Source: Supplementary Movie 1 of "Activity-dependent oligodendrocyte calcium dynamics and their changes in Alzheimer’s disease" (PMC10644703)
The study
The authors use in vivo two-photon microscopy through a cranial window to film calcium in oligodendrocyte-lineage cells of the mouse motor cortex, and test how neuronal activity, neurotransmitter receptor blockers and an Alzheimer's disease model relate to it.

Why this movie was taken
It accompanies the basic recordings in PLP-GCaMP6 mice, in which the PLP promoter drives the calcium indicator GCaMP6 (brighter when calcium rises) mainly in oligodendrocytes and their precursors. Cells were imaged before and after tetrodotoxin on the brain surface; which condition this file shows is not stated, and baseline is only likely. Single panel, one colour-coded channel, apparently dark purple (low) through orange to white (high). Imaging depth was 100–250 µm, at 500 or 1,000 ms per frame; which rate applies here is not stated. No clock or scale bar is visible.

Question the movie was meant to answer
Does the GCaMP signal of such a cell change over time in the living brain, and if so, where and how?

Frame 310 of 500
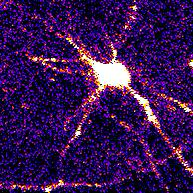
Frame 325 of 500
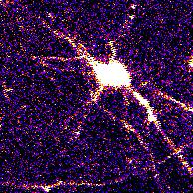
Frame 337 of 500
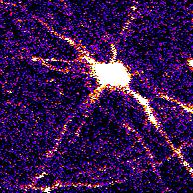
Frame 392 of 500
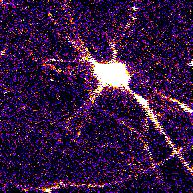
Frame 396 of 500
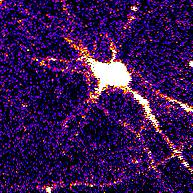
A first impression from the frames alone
Calcium rise starts in the outer branch, then reaches the soma-facing part and one strand stretch. Seen: the branch lights first in its outer stretch (half-way at about 335–336). The tip and the adjoining strand stretch follow at about 337–341, and the part near the soma at about 341–344. The rest of the strand does not follow. Known: oligodendrocyte processes connect to sheaths, and sheaths can signal apart from the soma. Inference: the branch and this strand stretch may be one process-plus-sheath compartment, with the signal starting between sheath and soma and spreading both ways. Starting at neither the soma nor the sheath is the unusual part.

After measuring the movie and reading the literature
Calcium rises first in a branch's outer third
In one event in a living mouse brain, the outer third of one arm of an oligodendrocyte-lineage cell lit up with calcium first, the parts nearer the cell body lit over the next 8 to 10 frames, and a short neighbouring stretch of fibre brightened, more weakly, about 5 frames after the start.

What could not be tested comes first. No z-stack, membrane or myelin label, unsaturated data or recording condition is available, so whether the branch joins the strand, whether that strand is a sheath, and what drives the signal all stay open. The evidence is one large event in one cell: 1 of 10 detected events in this movie, and the longest of 36 in the three movies.

What is seen: a thin branch runs down and left from the soma, and its outer part is nearly invisible at rest. At frame 334 its outer third, about 15 um and including the swelling near its tip, begins to brighten together. Half-rise is near frame 336 there, 338 at 65-75 px, 341 at 45-55, 344 at 25-35. Two brightness measures agree on this order, and two segments with similar rises differ by eight frames, so clipping does not make it. The rim of the soma hardly changes (z <= 1.1); its interior is saturated and unreadable.

The outward part is weaker. The junction follows at 339 and the left strand stretch at 341, but the strand is noisy: simple thresholds place it at 342-353, and two of its sample points reach only z of about 3. Inner and outer parts also step up together near 339-341, so recruitment of neighbouring hot spots fits about as well as a travelling wave. The strand right of the junction stays level. The neighbouring bleb was falling after its own event, so it is no clean control.

One compartment from branch into strand is possible: the change forms an unbroken ribbon, and at frame 130 both parts brighten, though below detection criteria. Against it, the strand fired alone at 319-322.

Two smaller events on this branch start in its middle and move inward. The full pattern repeats in 0 of 2 other movies; Movie 3 offers one scattered, suggestive case and one near-simultaneous counter-case, and Movie 2 none. Those movies come from the Alzheimer-model comparison.

The paper's Fig. 1G,H shows this cell and marks active spots on branch, tip and strand, without order of onset. The nearest papers opened report process-restricted transients in culture and in cortical precursors in vivo. What is left as new is one measured outer-first example in vivo. Older work was not reachable.

Verdict: the order is real; it is a single instance of a known class, and the process-plus-sheath reading is unproven.

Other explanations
(1) Stepwise recruitment of neighbouring hot spots rather than a travelling wave: for, two steps at 334 and 339-341 and hot spots at 50 and 68 px that fire on their own; against, later half-rises at 40, 30 and 20 px; not excluded; 0.4. (2) Branch overlies or runs beside the strand without joining: for, strand fires alone at 319-322 and the right side never follows; not excluded; 0.4. (3) Local extracellular input confined to the branch: no test available; 0.2. (4) Focus shift: the bleb dimming might suggest it, but frames 325 and 328 already show it dim before 334, and strand, right branch, rim and background stay level while registration is stable; 0.04. (5) Display floor or saturation setting the order: two measures and amplitude-matched segments argue against; the colour-table fit was imperfect; 0.03. (6) Process of another cell: the rise fades toward this soma, ownership likely but unproven; 0.07. Rivals are not exclusive.

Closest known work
Nearest opened: PMC7438061: cultured oligodendrocytes show spontaneous transients in small process segments lasting a few seconds, none in the soma. Same: process-born. Differs: culture, confined. PMC10709653: in vivo mouse cortex OPCs, signals mainly in process microdomains, neighbours sometimes co-active, soma rare. Differs: cell stage, no order of spread in passages read. Left as new against these: one in vivo example with a measured outer-to-inner order over about 20 um. Also opened: PMC5052029 (local dendritic and near-simultaneous global NG2 signals), PMC13318057 (model with short travelling waves), PMC12148935 (zebrafish myelin events), PMC10767123 and PMC3063786, no matching propagation passage found. Recalled, not opened: Battefeld 2019, Krasnow and Baraban 2018, older culture work on calcium-wave initiation sites in oligodendrocyte processes, which may already describe this.

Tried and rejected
Simultaneous onset, drift, duplicate frames and global brightness change were tested and rejected. First path detoured at 86-100 px and was redrawn. The assumed 'Fire' colour table has median residual 26, so timings were repeated on luma. Event onset maps are centre-out by thresholding and are not used as evidence of spread. Assigning Pre or TTX failed. Corrected on review: the start zone reaches nearly to the tip, so it is not mid-branch; the neighbouring bleb was not a flat control; the steady two-way wave was too strong.

